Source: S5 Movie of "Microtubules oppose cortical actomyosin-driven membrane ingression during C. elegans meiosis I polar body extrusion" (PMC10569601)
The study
The authors film living C. elegans oocytes during meiosis I polar body extrusion, and test what microtubules near the cortex, and proteins such as CLS-2 (a CLASP family microtubule regulator), do there.

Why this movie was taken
It illustrates how microtubule foci near the cortex were detected and classed with Imaris software. Left, control oocyte; right, oocyte from a worm homozygous for the null allele cls-2(or1948). Top, GFP::TBB-2 (beta-tubulin, green), marking microtubules. Bottom, the computed Imaris surfaces, coloured by mean tubulin intensity: blue weak, purple/magenta medium, red strong, with the same cutoffs for both genotypes. Signal outside the oocyte, including sperm-associated signal, was to be excluded from the count. Oocytes were dissected out of the worm (ex utero). Projections of all focal planes after rotation in Imaris; the methods give 16 planes 1 µm apart, every 10 s. The related figure covers anaphase B; no clock is printed, so the exact time span is unsure. Scale bar length is not stated for this movie (10 µm in most figures).

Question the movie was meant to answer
How do the number, intensity and distribution of microtubule foci compare between control and cls-2 oocytes over time?

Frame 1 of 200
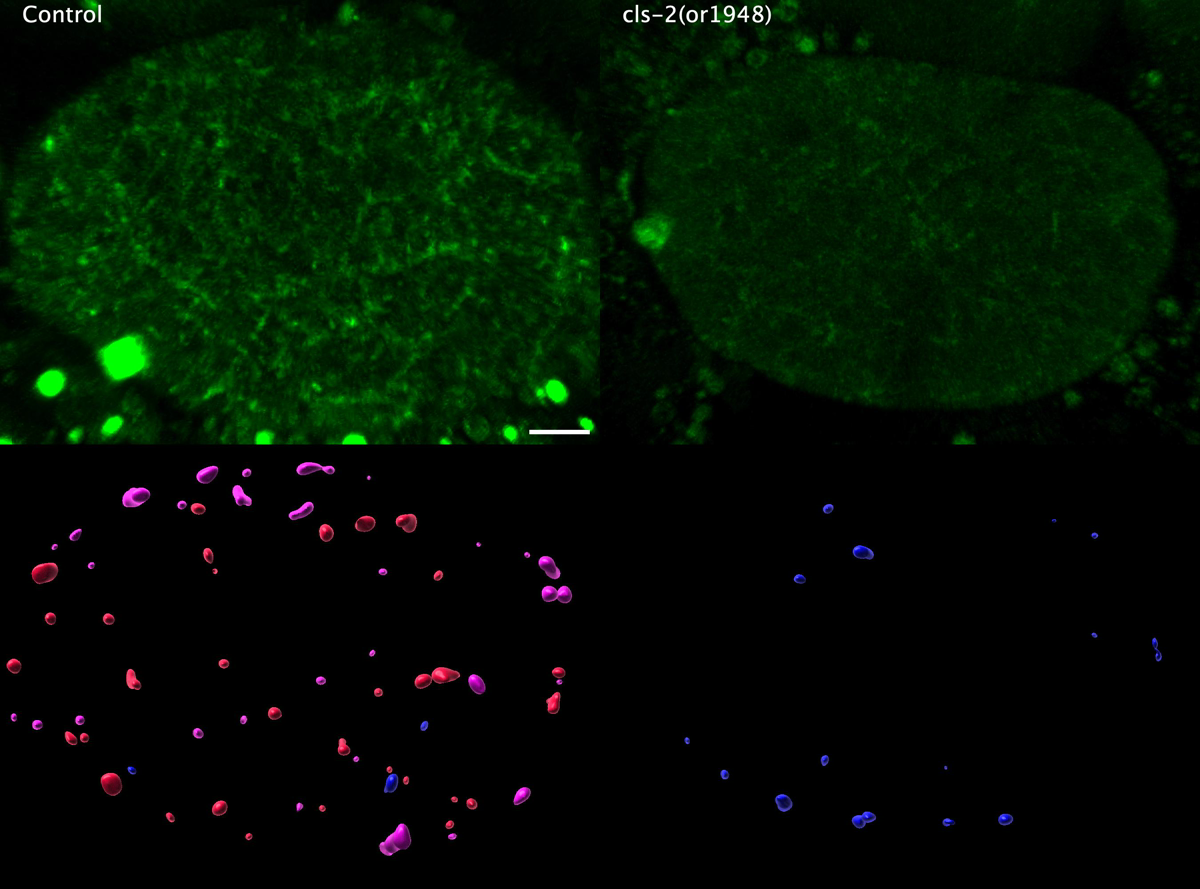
The control oocyte maintains a dense network of short microtubules, while the oocyte lacking CLS-2 has a much sparser one. Each is a large cell in meiosis I, when a small spindle without centrosomes sits against the cortex and an actomyosin ring pinches half the chromosomes into a tiny polar body. Microtubules also lie beneath the rest of the surface, away from the spindle. In other systems CLASPs keep microtubules growing by suppressing catastrophe and promoting rescue (PMC6035287), so the null mutant tests whether CLS-2 sustains this population too.

GFP::TBB-2 marks both polymer and free tubulin. In the control it resolves into tangled filaments and bright foci, and the detected foci, about sixty of them, are nearly all medium or strong and spread across the cell. The mutant shows faint, fine texture over a diffuse haze, with about fifteen foci, all weak. Less polymer, shorter-lived microtubules or less bundling could each explain this; lower reporter expression could contribute, since the cutoffs are shared.

The square, very bright body at the control's edge is probably its meiotic spindle, shortened before anaphase elongation, and the rounder bodies around it are probably sperm. The compact bright mass at one end of the mutant is probably its spindle; cls-2 spindles are known to be disorganised and to lack clear poles (PMC7571700). Neither has a matching surface, so spindles seem to have been left out of the count. No polar body is identifiable yet.

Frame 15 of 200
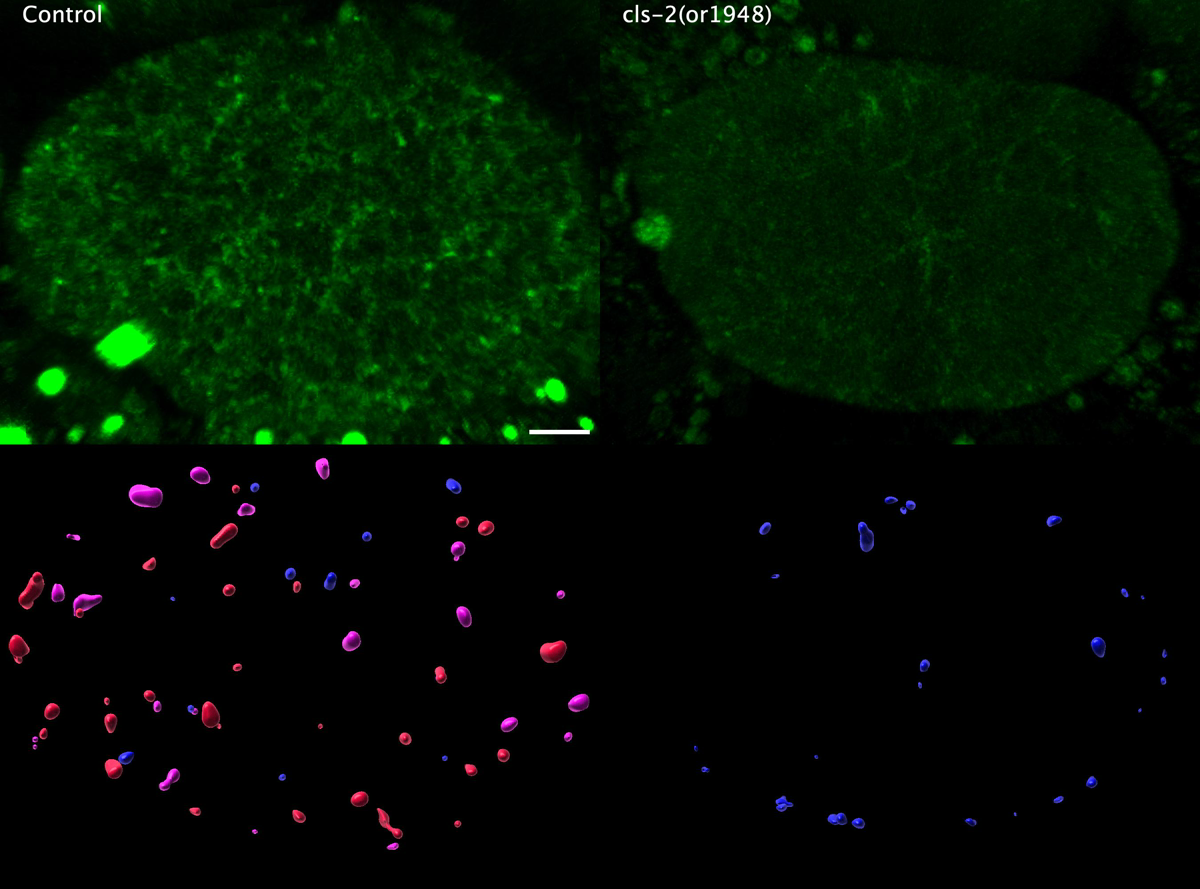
The control oocyte keeps its cortical network while its parts turn over: tubulin foci remain several dozen and mostly medium or strong, but from one image to the next, probably about ten seconds, fewer than one in five keeps its place. Such replacement fits dynamic microtubules that grow, cluster and depolymerise locally, although foci drifting between images or crossing the detection threshold would look similar. More weak foci now sit among the strong ones, while the filaments between them are about as long as before. The spindle at the cell's edge has changed from square to slightly oblong, lengthening by about a sixth, as expected if anaphase elongation is starting.

The oocyte without CLS-2 still assembles some polymer, as faint filaments show near its middle and along one side. They yield a few detected foci, all still weak, with most others near the cell's outline. Nucleation is therefore not abolished, which fits a defect in sustaining or bundling microtubules, but does not prove it. About a third of its foci keep their places between images, so they are not obviously shorter-lived than the control's. The mass at its end, probably the spindle, again has no surface.

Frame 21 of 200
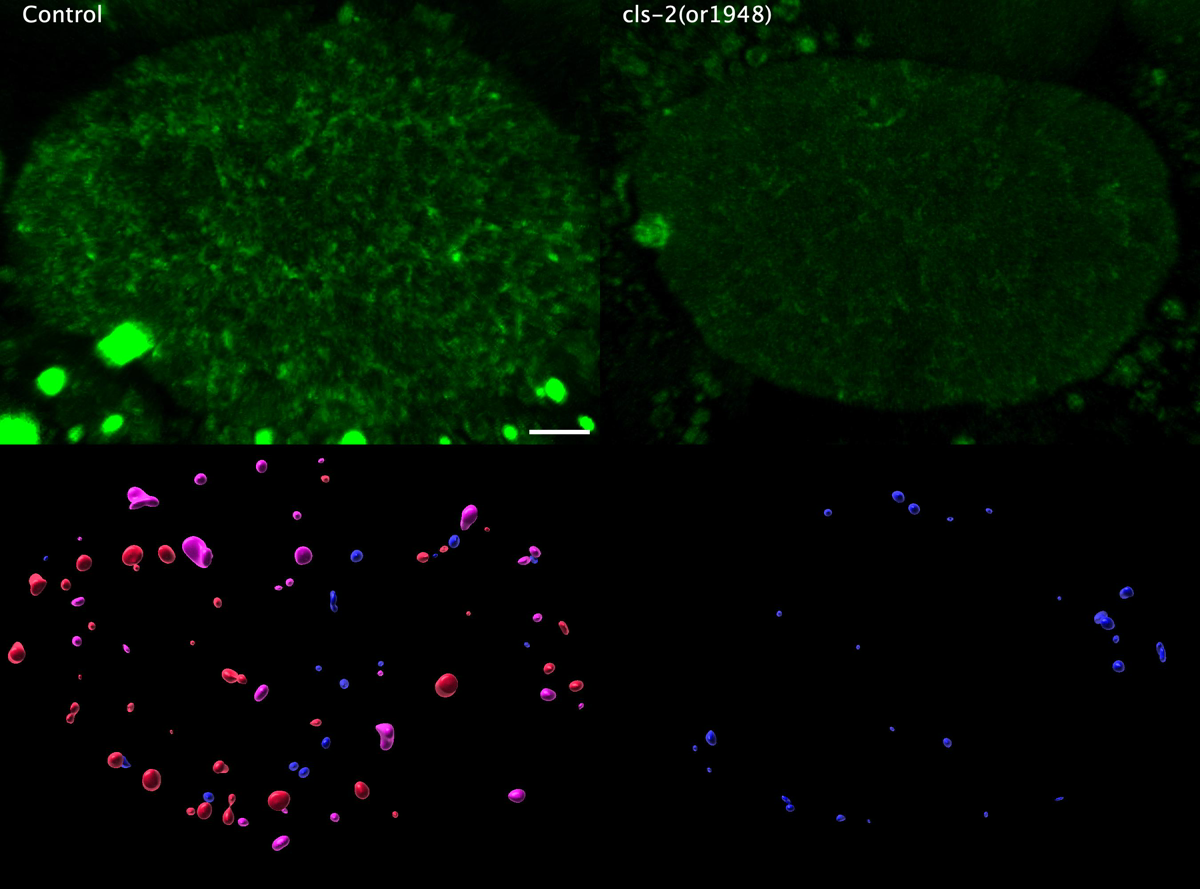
The control oocyte keeps remodelling its cortical microtubules without losing them. Its foci rise modestly, to nearly seventy, as medium and weak ones are added and the strong class grows only slightly; many have vanished, appeared or changed shape. Turnover is uneven: about one in five stays in place, including a few near the cell's edge. These may be longer-lived bundles, or sites where polymer is repeatedly rebuilt. The network between them remains finely filamentous.

In the oocyte without CLS-2, the faint filaments near the middle have largely faded, and the small foci there are gone or replaced by tiny ones. A few weak foci now group toward the end opposite the spindle, and none reaches the medium class. The mutant therefore forms polymer that does not build up, as would be expected if microtubules lacking CLS-2 are short-lived. Yet about a third of its foci stay in place, so short life is not shown here, and movement out of focus could also remove a filament.

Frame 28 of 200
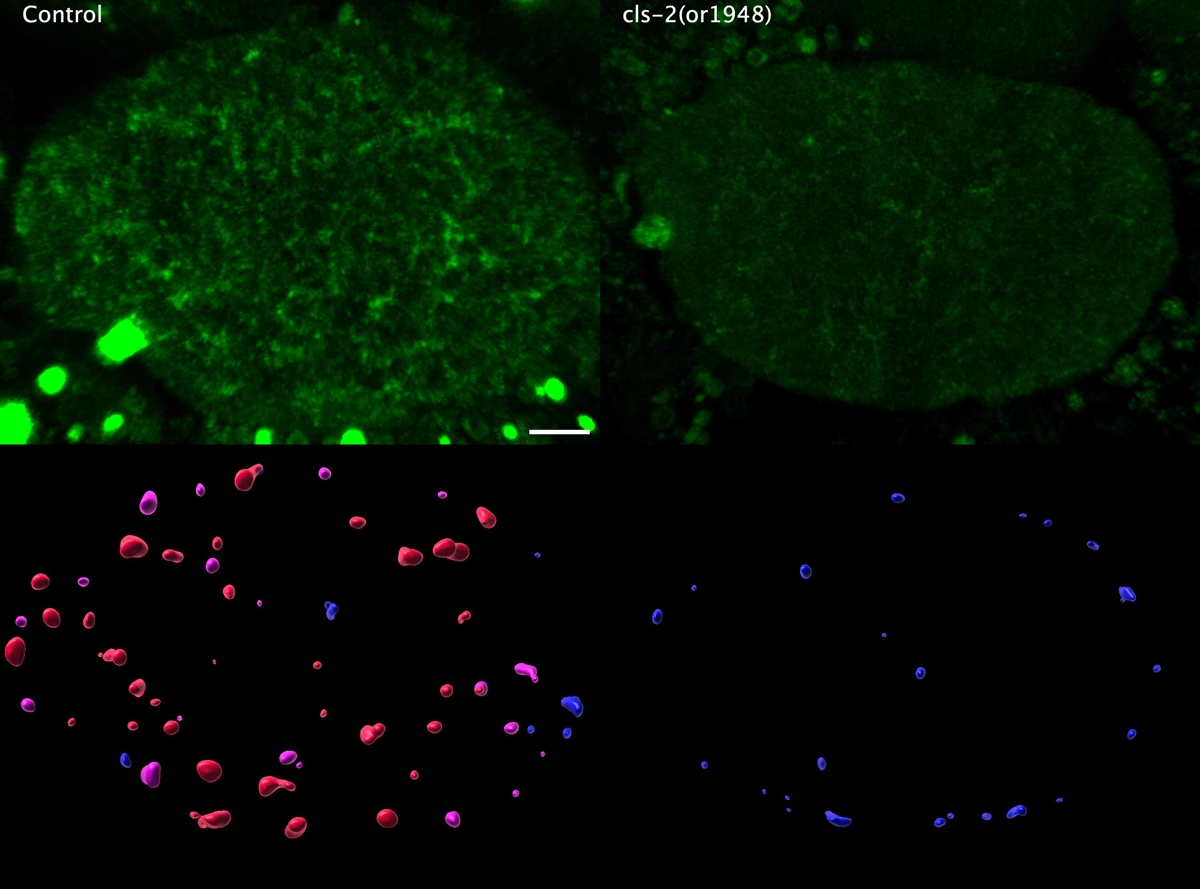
The control oocyte keeps rebuilding its cortical foci while losing some of the dimmer ones. About a dozen fewer foci are detected, nearly all from the weak and medium classes; the strong ones hold steady at just over thirty and so make up a larger share. Weak clusters may have depolymerised or merged, though a small brightness shift across the shared cutoffs would do the same. Turnover stays uneven: one strong focus at the cell's edge and one weak focus in the middle remain near their earlier places, while a large medium focus has gone. The oocyte's edge beside the spindle has drawn in slightly, perhaps the beginning of the spindle-associated furrowing that precedes polar body extrusion, or a small settling of the cell.

In the oocyte without CLS-2, the group of foci at one end has dispersed, so that clustering was transient. About twenty weak foci now lie mostly around the outline, especially along one side. Their sites change but their intensity class does not, again suggesting polymer that forms without accumulating. Its spindle is slightly dimmer than at the start.

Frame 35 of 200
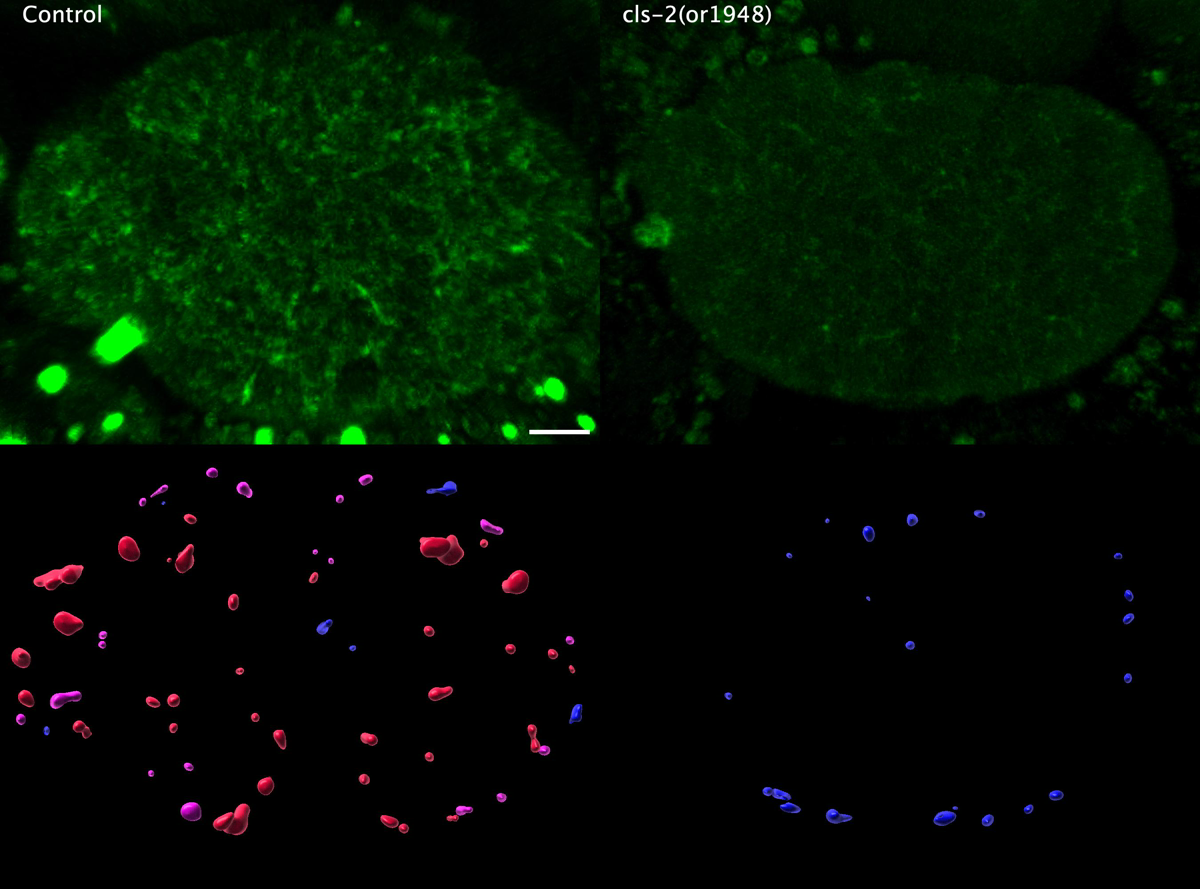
The control oocyte is gathering some cortical microtubules into longer bundles, with two elongated filaments now standing out from the network, one near the middle and one toward the side lined by sperm. These could be microtubules growing along each other or existing ones sliding together. Neither the total number of foci, just under sixty, nor their mix of classes changes, so bundling here is local and does not shift the cell's overall polymer balance. A large strong cluster near that side and the weak focus in the middle stay close to their previous places, while most others are replaced. The spindle stays slightly oblong and becomes narrower.

The oocyte without CLS-2 still has about twenty foci, all weak and mostly at its outline. Several along one side remain near their earlier positions, so not all mutant foci are short-lived; low polymer per site describes the defect better than rapid loss alone. Cortex seen edge-on may favour detection there. A shallow dent marks that side of the outline, perhaps a small cortical furrow.

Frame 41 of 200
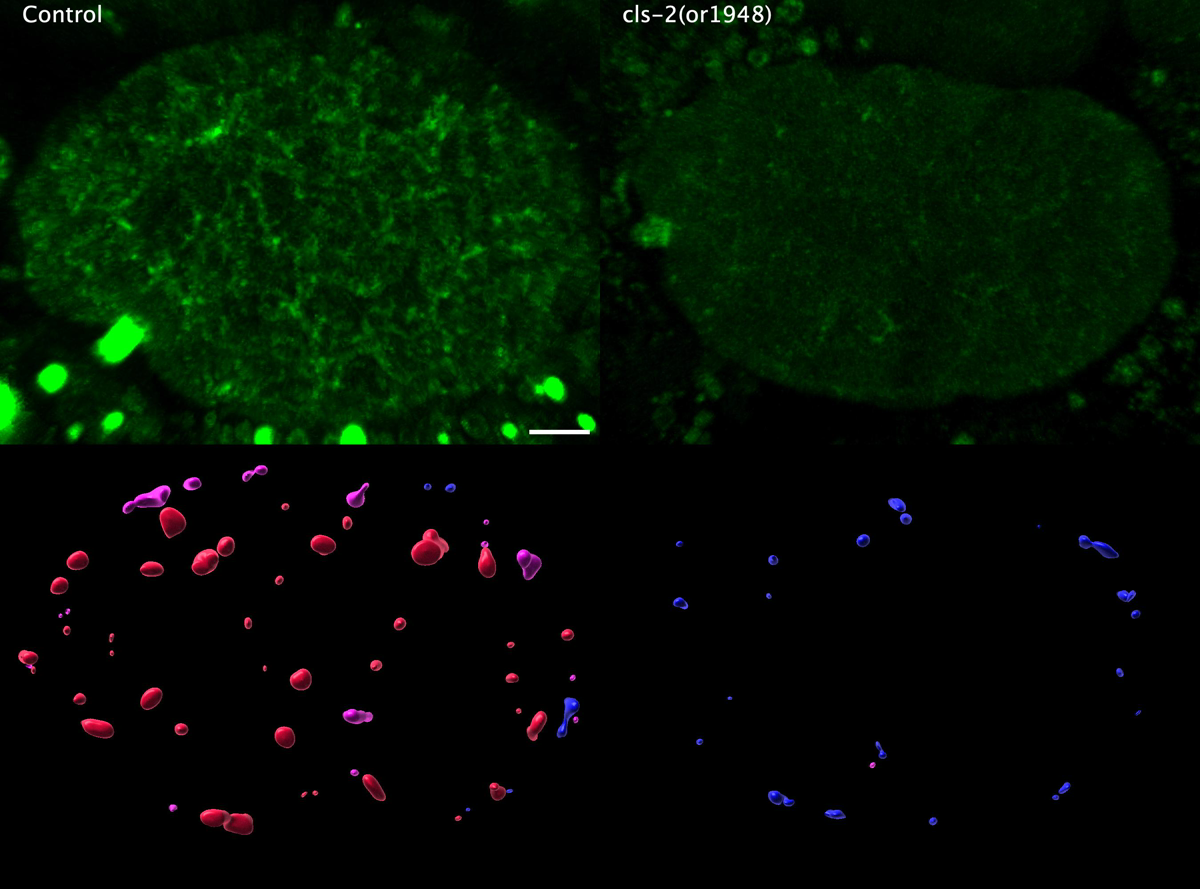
The control oocyte dismantles or disperses the two long bundles seen earlier while keeping its network, which now looks branched and mesh-like, with a new short, bright bundle off-centre. Bundling there is therefore brief and reversible. Foci remain several dozen, and the strong class makes up a larger share. The weak focus in the middle has gone, but a large strong cluster and a weak focus at the cell's edge persist, so some sites hold or rebuild polymer longer than others. The edge beside the spindle has drawn in further, leaving a notch there; this fits cortical furrowing around the spindle, although pressure or settling after dissection could contribute. The spindle is now clearly longer than wide, in keeping with anaphase elongation.

The oocyte without CLS-2 forms a small tuft of filaments near its middle, where one tiny focus reaches the medium class for the first time. Stronger accumulation is thus rare rather than impossible without CLS-2. The other foci, about twenty, stay weak and mostly peripheral. Its outline is gently uneven, and the shallow dent stays in place, so it is probably a lasting furrow rather than a passing ripple.

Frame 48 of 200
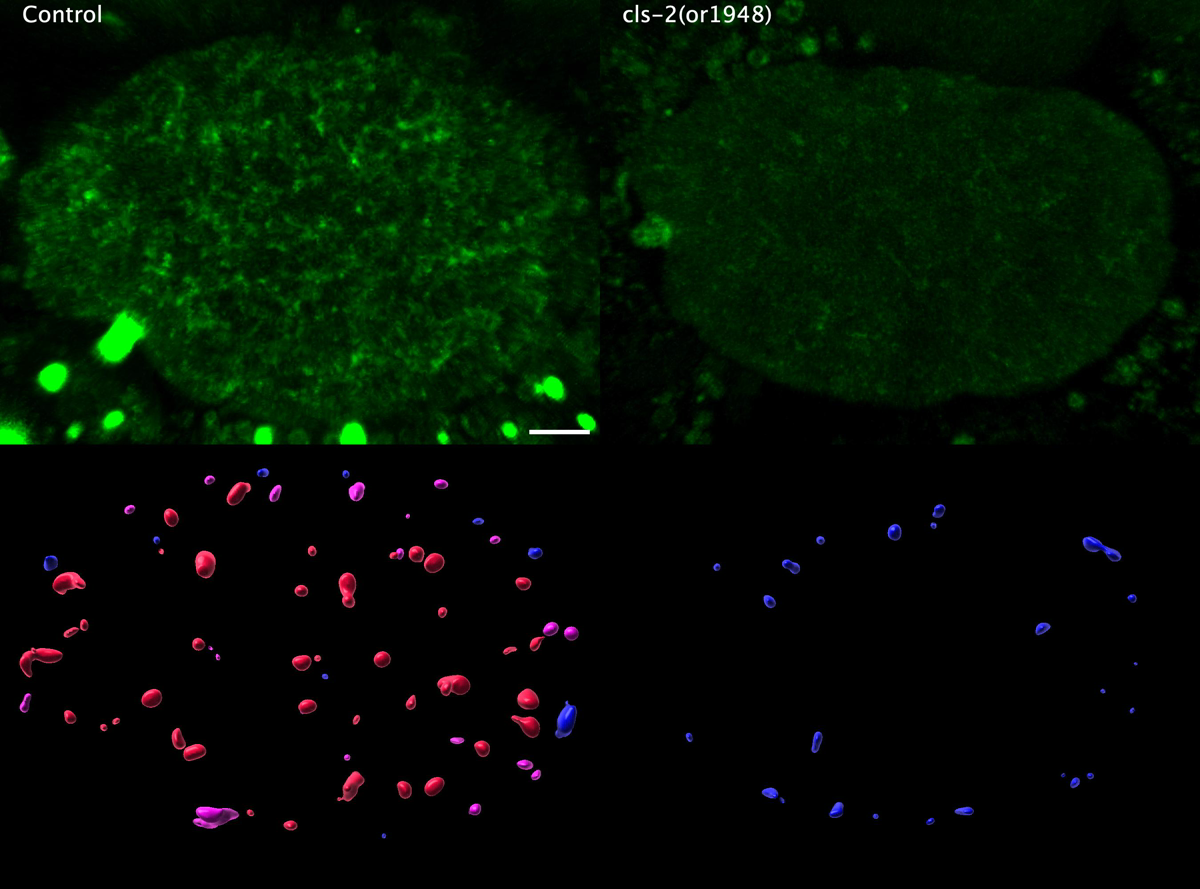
The control oocyte redistributes its cortical microtubules into more, mostly smaller foci, without losing the network. The short, bright bundle has dispersed, while bright puncta and a curved strong focus now mark one end of the cell. Weak and medium foci have increased again around the edge, so the intensity mix keeps fluctuating. The cluster near the sperm-lined side stays in place but drops from strong to medium, suggesting that a lasting site can lose or loosen polymer without vanishing, although a small change in depth could also lower its class. A weak, elongated focus at the far edge also persists. The notch beside the spindle remains, and the adjoining edge seems slightly further in, consistent with furrowing around the spindle or continued settling.

In the oocyte without CLS-2, the small filament tuft fades and its medium focus disappears, so that accumulation was brief. About two dozen foci remain, all weak, and a paired one at the edge stays near its earlier site. Mutant sites can therefore last while still holding little polymer. The shallow dent in its outline is still present, although the rest of the edge looks fairly smooth.

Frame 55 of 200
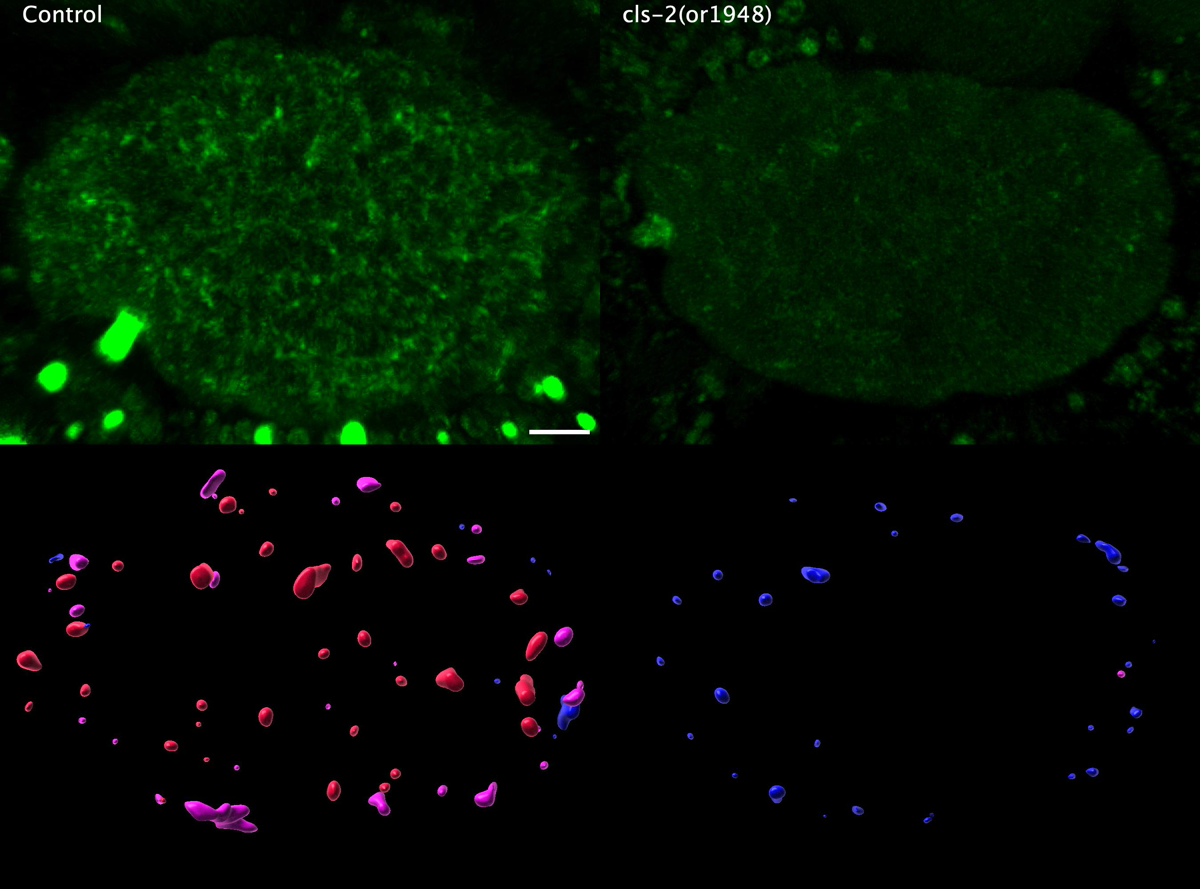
The control oocyte keeps its network while reshuffling polymer within it, and several sites now clearly outlast the turnover around them. A large strong focus off-centre and a strong pair near one end stay close to their earlier places, whereas many smaller foci between them are replaced. The weak, elongated focus at the far edge gains a medium-intensity neighbour, and the cluster near the sperm-lined side stays medium but spreads along the edge, so polymer may be added around lasting sites. At the opposite end, the curved strong focus gives way to a compact one. Local growth and disassembly could explain these changes, as could clusters merging, splitting or shifting in depth.

The oocyte without CLS-2 has slightly more foci, close to thirty, many of them tiny. One small medium focus appears among weak ones near one end, a second sign that stronger accumulation is possible but rare. The paired edge focus persists, again showing that mutant sites can last while holding little polymer.

